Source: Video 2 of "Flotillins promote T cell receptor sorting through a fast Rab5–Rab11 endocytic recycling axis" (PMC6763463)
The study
The authors use photoactivatable fluorescent proteins in living Jurkat T cells, activated on glass coated with anti-CD3ε and anti-CD28 antibodies, to follow internalised TCR through intracellular compartments and test the role of the membrane proteins flotillin-1 and -2.

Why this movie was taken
To follow TCRζ photoactivated at a chosen site inside the cell. All cells are wild type and express TCRζ-PSCFP2 (cyan, the photoactivated form) plus an mCherry marker (magenta). Four panels, each with the merge on the left and cyan alone on the right. Top left: TCRζ-mCherry, activated in the central marked compartment. Top right: TCRζ-mCherry, activated in cytoplasm without marked endosomes ("Cytosolic PA", control). Bottom left: flotillin1/2-mCherry compartment. Bottom right: Rab11a-mCherry compartment. A two-photon laser (800 nm) activates a region (red circle) 2.5 µm inside the cell during the first 10 frames; the stated image plane is z = 0 µm. Frames are 30 s apart, played at 10 per second. No clock or scale bar is visible in the frames checked.

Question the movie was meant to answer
Where does photoactivated TCRζ signal appear over time, does any reach the plasma membrane, and does this depend on the site activated?

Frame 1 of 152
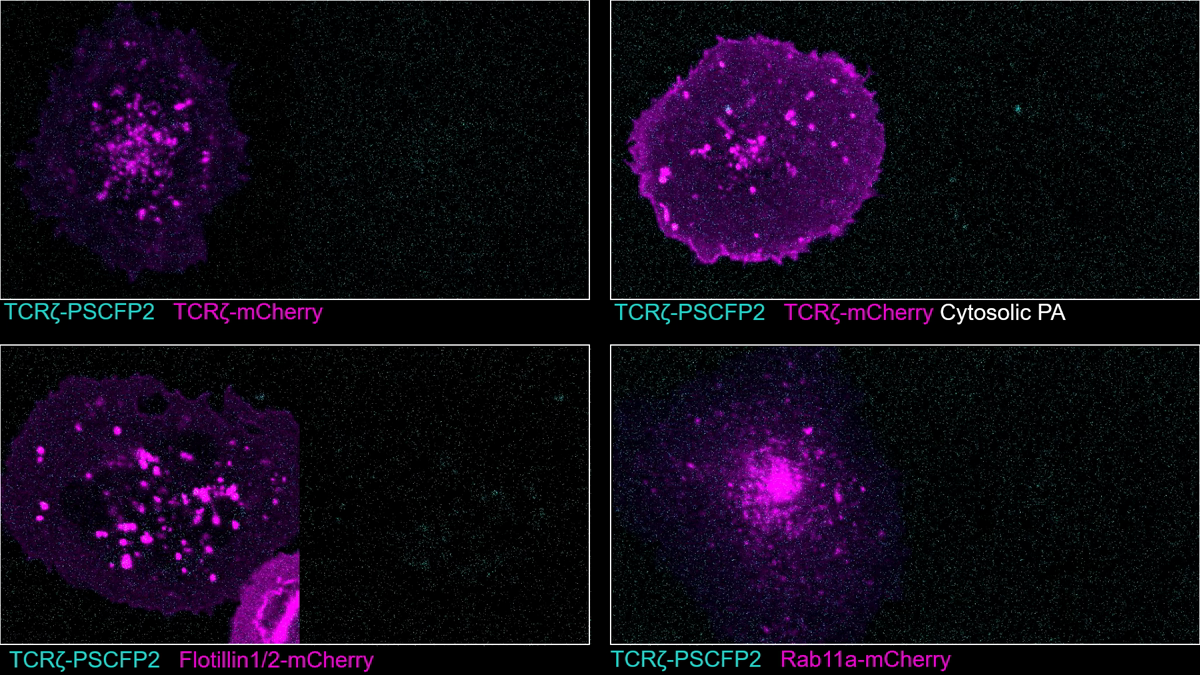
These Jurkat T cells have settled on glass coated with anti-CD3ε and anti-CD28, which mimics an antigen-presenting surface and engages their T cell receptors. TCRζ is the receptor's signalling chain. It is known from other work that engaged receptors are internalised into endosomes, and from there are either degraded or returned to the surface, with Rab11a marking a major recycling compartment. Flotillin-1 and -2 are membrane-associated scaffold proteins found on both the plasma membrane and endosomes. Photoactivating TCRζ-PSCFP2 at one internal site gives that pool a time stamp, so any signal that later appears elsewhere should have travelled from there, provided activation stayed confined.

The cells are already spread, with short spikes along the edges of several. TCRζ-mCherry marks both the surface and internal vesicles, clustered centrally in the endosome-targeted cell and more scattered in the cytosolic control, so an internal receptor pool already exists. Flotillins label large, dispersed vesicles plus a fainter surface layer, whereas Rab11a concentrates in one dense central cluster, probably around the centrosome, with small vesicles around it. Photoactivated TCRζ is still close to background everywhere, apart from a tiny spot in the control cell and faint specks in the flotillin cell. This is essentially the baseline, and no transport can be read yet.

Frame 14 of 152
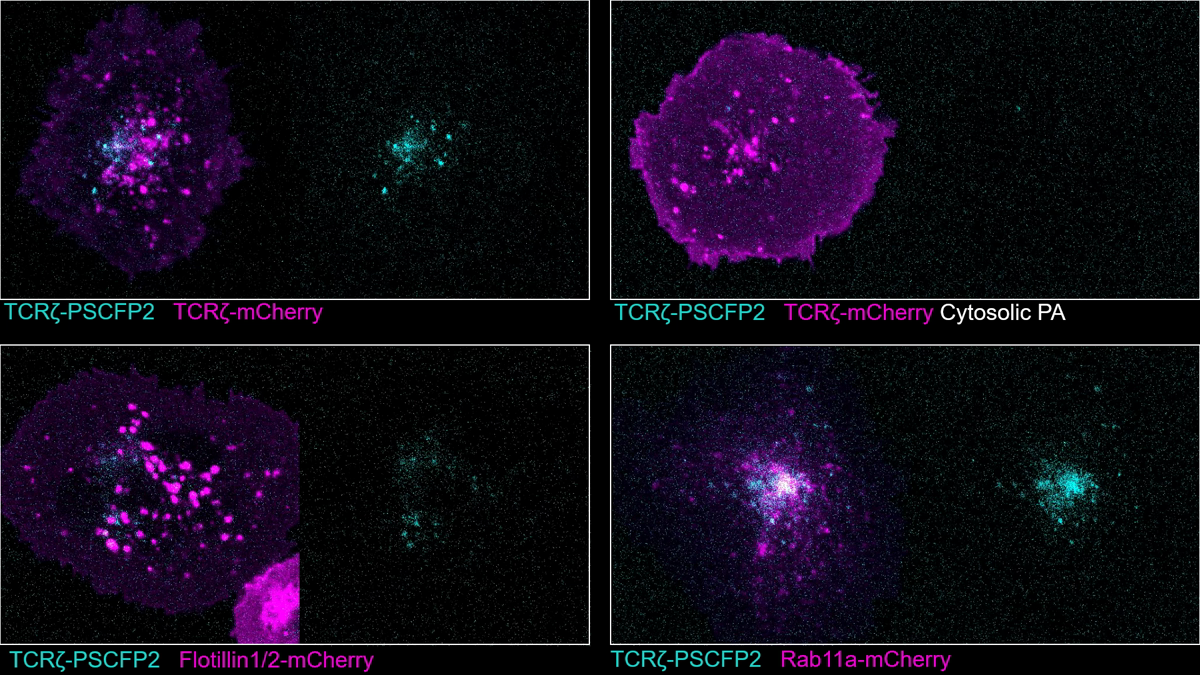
The cells are about 2 min into photoactivation, and activated TCRζ already appears in vesicles outside the targeted stores, in a pattern that depends on the site. TCRζ-PSCFP2 builds up steadily as a hazy central cloud in the endosome-targeted and Rab11a cells. Some of this haze may be out-of-focus light from the activated pool 2.5 µm deeper. Sharp TCRζ spots multiply around both clouds, some well away from the centre, probably as endosomes move along microtubules into the imaged plane. The laser is still adding label, so rising brightness cannot yet be read as transport; only the distant spots hint at it.

In the Rab11a cell, the brightest TCRζ overlaps the dense Rab11a core, consistent with receptor residing in recycling endosomes. The Rab11a core and the vesicles around it dim meanwhile, probably from bleaching. The flotillin cell shows a weaker patch, then a second one among another group of flotillin vesicles; overlap is only partial.

The control cell gains no signal, and its small spot was there at the start. This is what one expects if activation needs a local receptor store. No cell yet shows clear TCRζ signal across its plasma membrane.

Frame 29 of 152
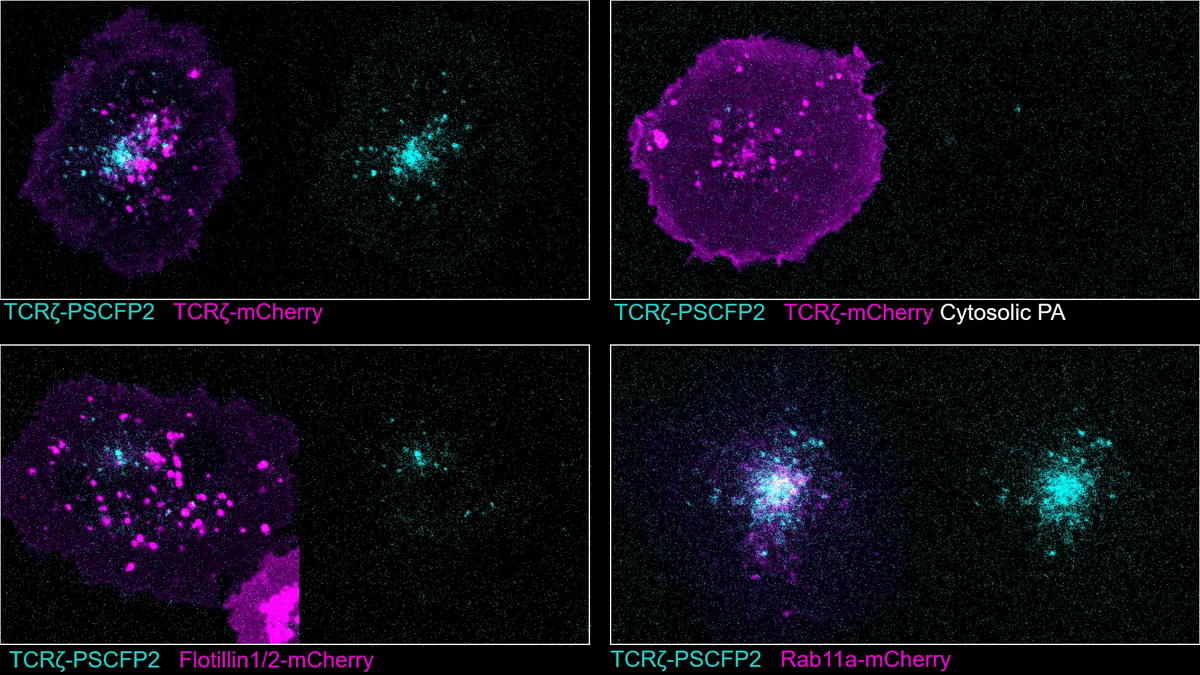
Photoactivation reaches its tenth and last image here, about 4.5 min in, and the targeted cells are loaded with labelled TCRζ that is already spreading. In the endosome-targeted cell, TCRζ-PSCFP2 spots grow more numerous and extend further from the central cluster, while a very faint haze fills much of the footprint. Vesicles fusing with the plasma membrane would spread receptor this way, but out-of-focus light from the deep pool could contribute, so this remains tentative.

In the Rab11a cell, the central store brightens and broadens while the laser is still adding label, and a haze that fades toward the cell edge appears around it. Rab11a itself dims by at least a third in the core, so bleed-through from the marker cannot explain the TCRζ gain; bleaching is the likely reason for the dimming. Many outlying TCRζ spots show little Rab11a, so receptor may sit in other carriers, or in ones with too little Rab11a to detect.

In the flotillin cell, TCRζ condenses into a brighter spot beside the large flotillin vesicles as the second patch fades.

Control vesicles move and some gather near the edge, yet no TCRζ-PSCFP2 appears, so stalled traffic cannot explain its absence. The control's tiny spot has stayed fixed and is probably not a trafficking endosome.

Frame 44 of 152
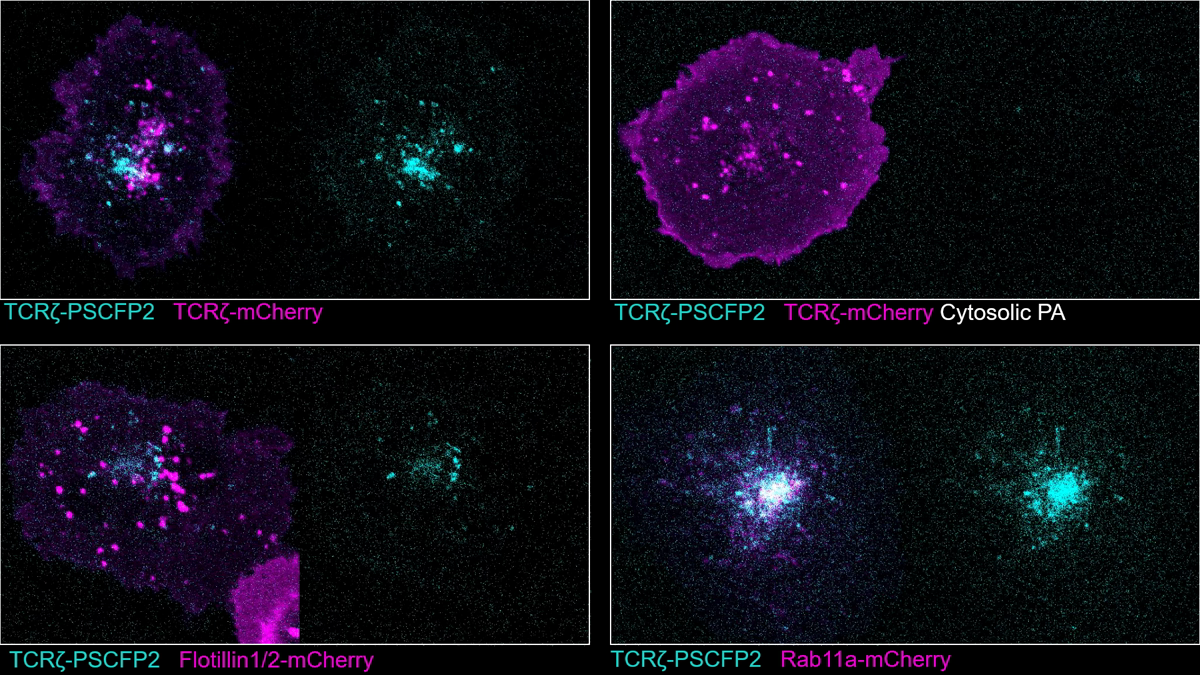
With activation over, the cells stop gaining label in their brightest stores and now redistribute what they have. The Rab11a core levels off at once and the endosome-targeted cell's total signal within a few images, which dates the labelling pulse to the first 5 min. By 7 min the endosome-targeted cell's faint TCRζ-PSCFP2 haze outlines most of the footprint and is slightly stronger near the margin than further in, as expected if receptor has entered the plasma membrane and diffused. Blur from a deep central store should instead fade toward the edge. The footprint has begun to shrink, by about a tenth so far. A weaker haze is also appearing along parts of the flotillin cell's margin.

In the Rab11a cell, a thin radial streak of TCRζ extends from the core, probably a tubule or a carrier moving along a microtubule. The core persists, and Rab11a partly recovers there, probably as unbleached endosomes arrive.

In the flotillin cell, the bright spot I described as condensing was transient. TCRζ spots shift repeatedly and now line up beside the flotillin vesicle cluster, mostly next to the vesicles rather than inside them. This could reflect contact or exchange between endosomes, but no transfer is visible.

The control cell pushes out a protrusion with TCRζ-mCherry vesicles at its base, yet gains no clear photoactivated signal.

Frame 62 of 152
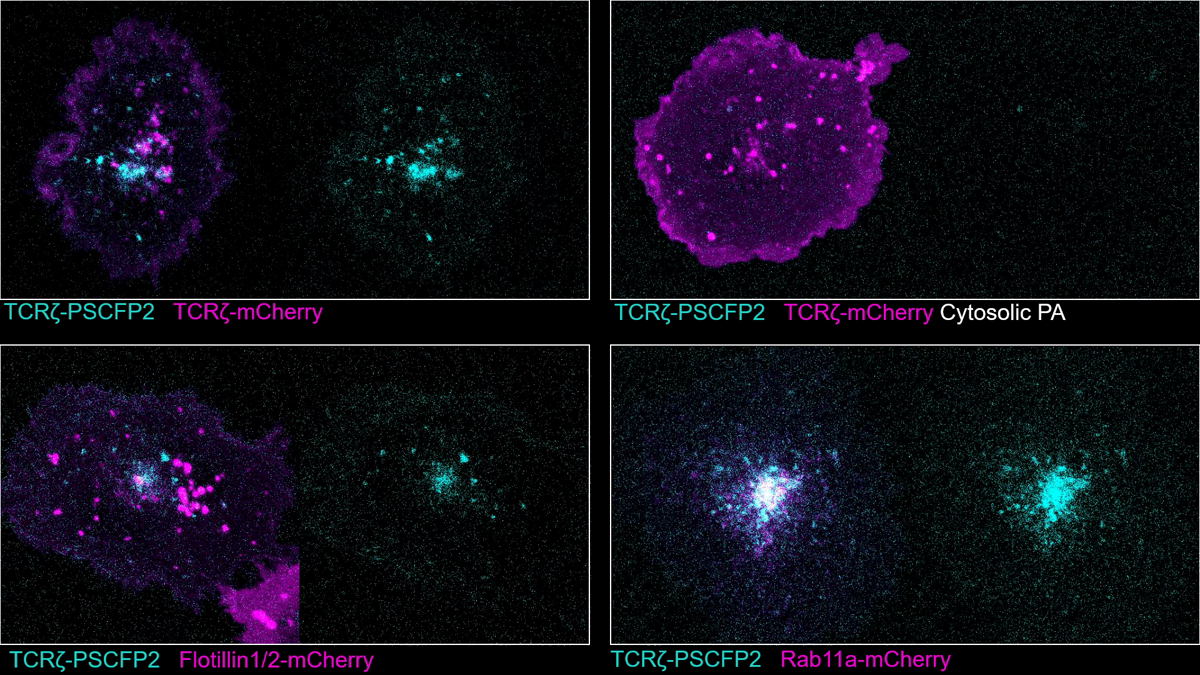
TCRζ from the flotillin compartment now seems to be reaching the plasma membrane about 5 min after activation ended, as in the endosome-targeted cell. Faint TCRζ-PSCFP2 comes to trace most of the flotillin cell's outline, including its margin far from the central store. Receptor inserted by vesicle fusion and then diffusing in the membrane would explain this better than blur from that store. The control argues against marker bleed-through or stray activation by imaging, because its surface TCRζ-mCherry is bright yet no matching outline appears.

The row of TCRζ spots beside the flotillin vesicles disperses by the next image, so that contact was brief. The flotillin cell's TCRζ patch then draws toward the middle of the footprint and its core nearly doubles in brightness. No label is being added, so receptor must be gathering in the imaged plane, probably by dynein-driven transport toward the centrosome or by descent of the deep store. Large flotillin vesicles pack beside the core without filling with TCRζ.

In the endosome-targeted cell, the outline persists and carriers remain between the centre and the edge. The Rab11a cell's radial streak was short-lived, and a second, beaded one appears briefly on the opposite side of the core. The core still holds most receptor; the diffuse signal around it rises but still falls off toward the edge, so it cannot yet be assigned to the surface.

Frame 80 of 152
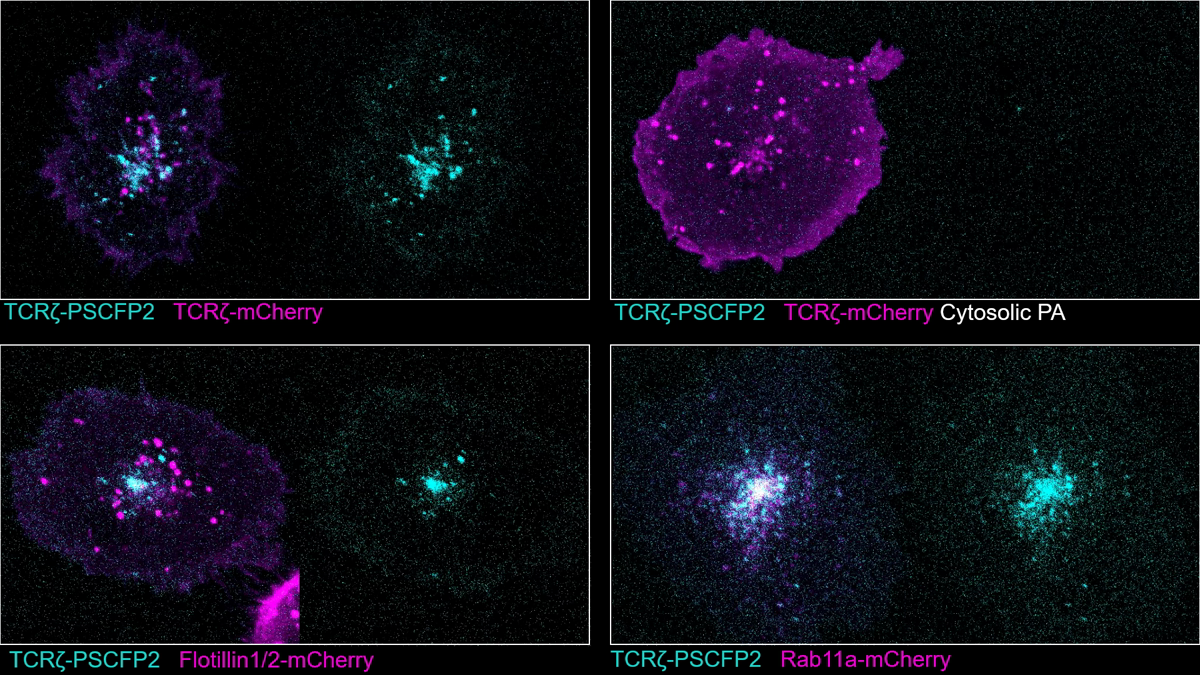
Photoactivated TCRζ now divides between central endosomes that persist and a surface-like pool, about 8 min after activation ended. In the flotillin cell, the TCRζ core tightens and brightens further, while its faint outline extends to nearly the whole margin. Receptor is therefore gathering centrally and appearing at the surface at the same time. The packed cluster of large flotillin vesicles breaks up, and the vesicles draw in around the core, probably through microtubule transport toward the centrosome. They carry no more TCRζ than their surroundings, although fainter flotillin signal overlaps the core. The TCRζ outline persists as the cell retracts from its neighbour, leaving thin membrane strands.

In the Rab11a cell, the core becomes slightly looser and dimmer, while the faint TCRζ-PSCFP2 haze that has been rising since activation levels out across the footprint. Recycling endosomes slowly feeding the plasma membrane would do this. The change in the core is small and bleaching could contribute, so surface delivery there remains tentative.

In the endosome-targeted cell, TCRζ carriers fall into radial rows, suggesting microtubule tracks. Its footprint has lost nearly a quarter of its starting area, so the contact with the glass is contracting while receptor is still being moved. Control vesicles also redistribute, yet no TCRζ-PSCFP2 outline forms.

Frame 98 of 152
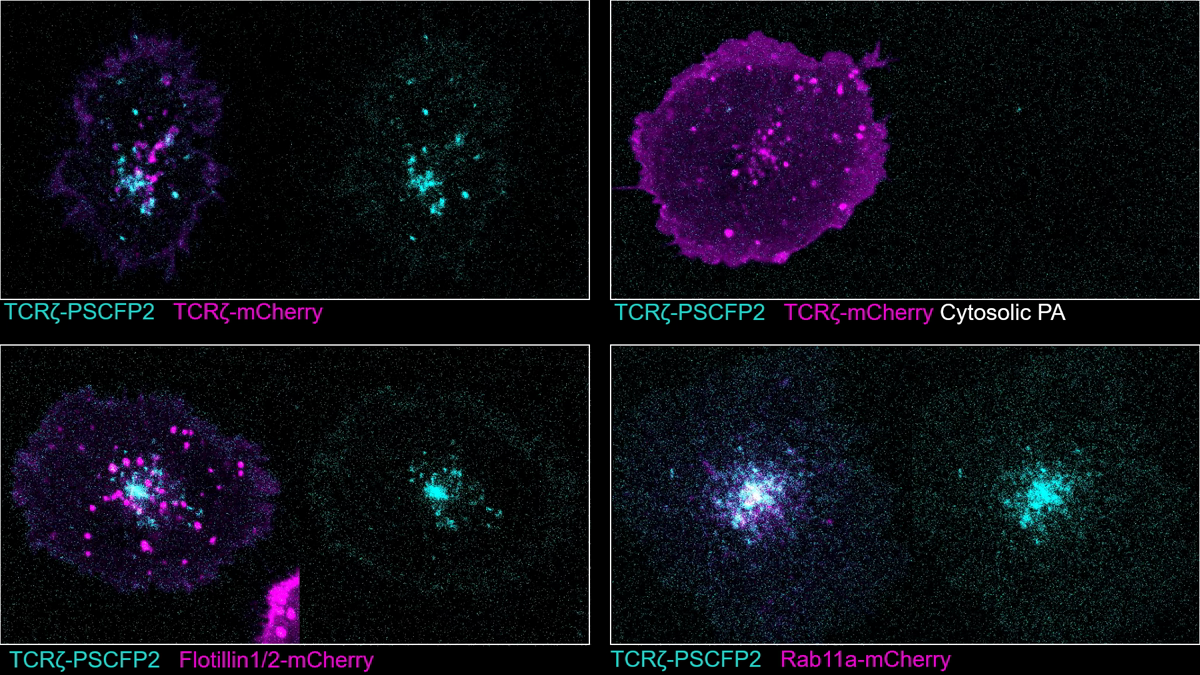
About 11 min after activation ended, central endosomes still hold much of the photoactivated TCRζ, while the surface-like pool persists. In the flotillin cell, TCRζ-PSCFP2 now traces the whole margin, brighter there than in the membrane just inside it, as the cell loses its strands to the neighbour and rounds up. Its compact TCRζ core keeps brightening, with small carriers scattered to one side. The large flotillin vesicles stay loosely gathered around the core, with some further out, and still carry little extra TCRζ, so this long closeness has not visibly loaded them with receptor.

In the endosome-targeted cell, the radial rows break up into fewer, separate TCRζ clusters. Vesicles rich in TCRζ-mCherry but with little TCRζ-PSCFP2 lie beside them, suggesting that internal receptor pools mix slowly. Some may hold receptor internalised later or outside the activated site.

The Rab11a core dips and recovers, so its earlier dimming was probably fluctuation, not steady emptying. Its haze has become nearly even from the middle of the cell to a visible edge, where before it faded outward, so a surface contribution is now more likely than blur alone. Control vesicles keep moving without gaining TCRζ-PSCFP2.

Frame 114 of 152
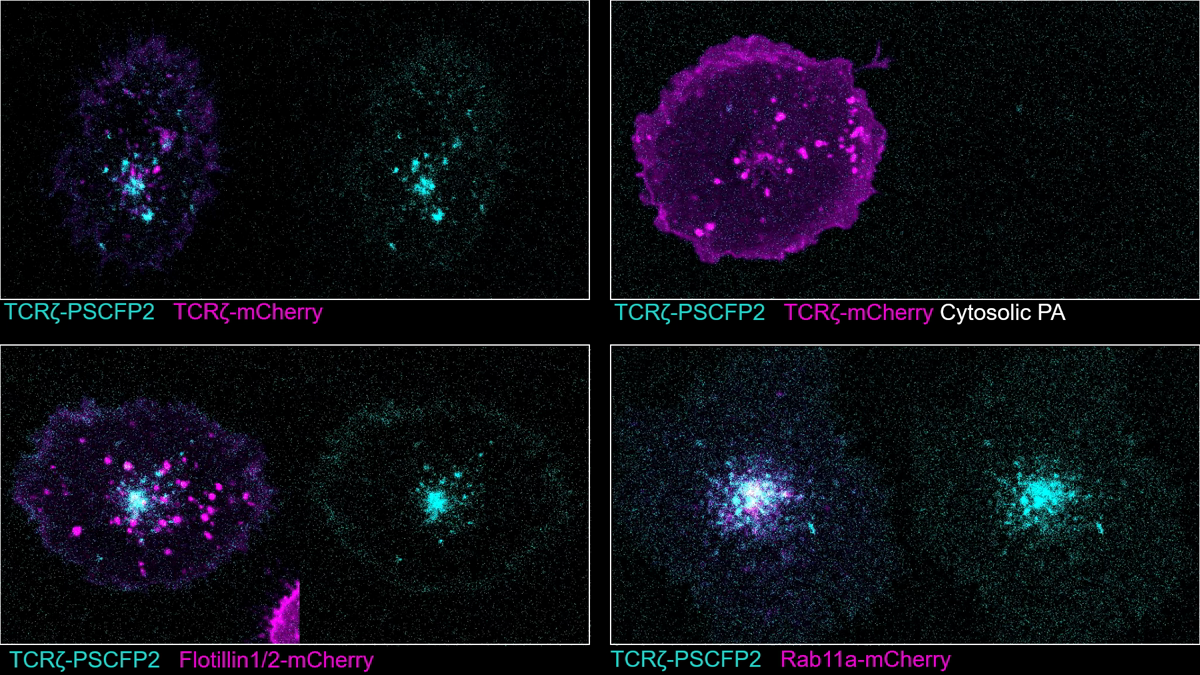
About 14 min after activation ended, the cells still hold TCRζ in central endosomes and in a surface-like pool, so the internal store is far from exhausted. In the flotillin cell, the closed TCRζ-PSCFP2 outline sharpens to about twice the brightness of the membrane further in, and strengthens most along one stretch of margin. Delivered receptor that has diffused around the plasma membrane would give the ring, with folded membrane at the edge adding to the contrast. The large flotillin vesicles crowd tightly around the TCRζ core and then move back out without visible loading, so this is reversible movement, probably by opposing microtubule motors.

In the endosome-targeted cell, TCRζ carriers beside the centre briefly gather into a rounded, ring-like structure with a dimmer middle, then compact again. This could be receptor on the limiting membrane of an enlarged endosome, or simply clustered vesicles.

The Rab11a cell sends TCRζ carriers out to one side of its core, one elongated and with little Rab11a. Its haze stays fairly even out to the cell edge, which favours a surface contribution over blur. Control vesicles crowd toward one margin, still without TCRζ-PSCFP2.

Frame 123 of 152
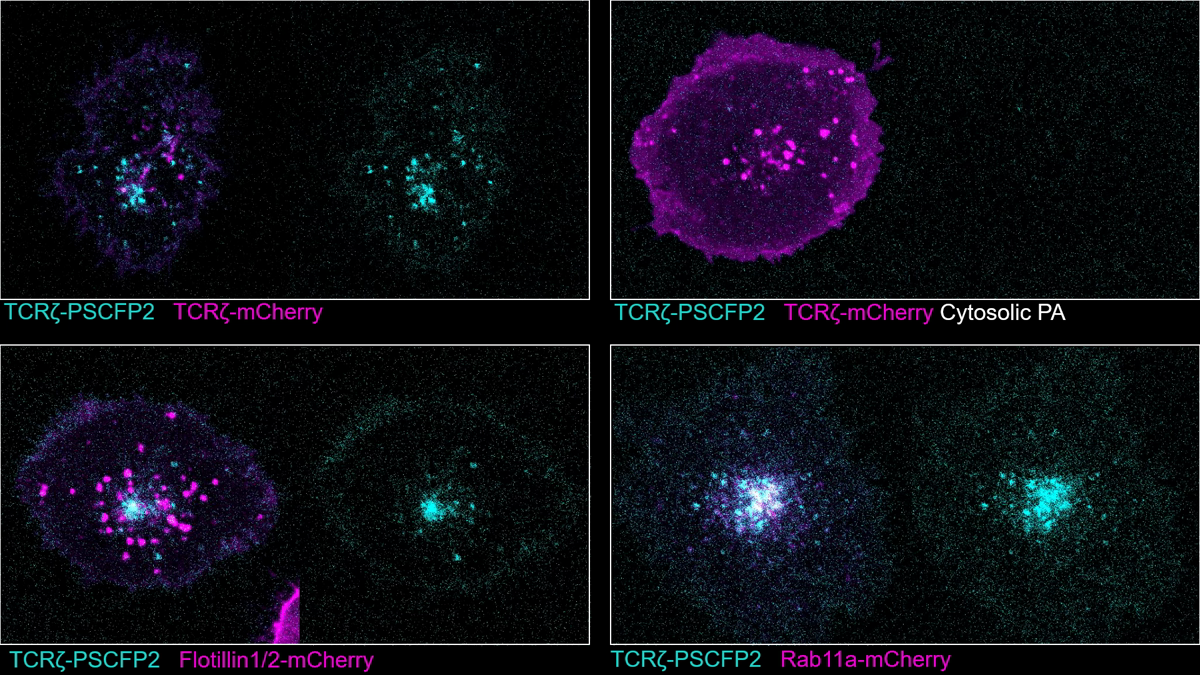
At 20 min, about 15 min after activation ended and the last new time point, the cells keep moving TCRζ in carriers without emptying their central stores. In the endosome-targeted cell, the rounded cluster beside the centre breaks up within about a minute, and smaller, separate TCRζ-PSCFP2 spots roughly double in number, a few near the far margin. Dispersal this quick favours grouped vesicles over the single enlarged endosome I considered earlier, though rapid fission of one endosome is not excluded.

In the flotillin cell, the TCRζ-PSCFP2 outline stays uneven and is strongest along one margin, where surface flotillin is also stronger. The match around the edge is close, and it was absent during early activation, when flotillin was already at the margin, so marker bleed-through does not explain it. Folded or ruffled plasma membrane carrying both proteins does, which supports surface delivery. The large flotillin vesicles draw in and ring the TCRζ core, again with little extra TCRζ of their own.

The Rab11a cell loses its elongated carrier, and small TCRζ spots now surround the persistent core; its haze is almost unchanged.

Some control vesicles shift back toward the centre while others stay at the margin. This traffic still brings no TCRζ-PSCFP2, so vesicle movement alone does not create the signal.

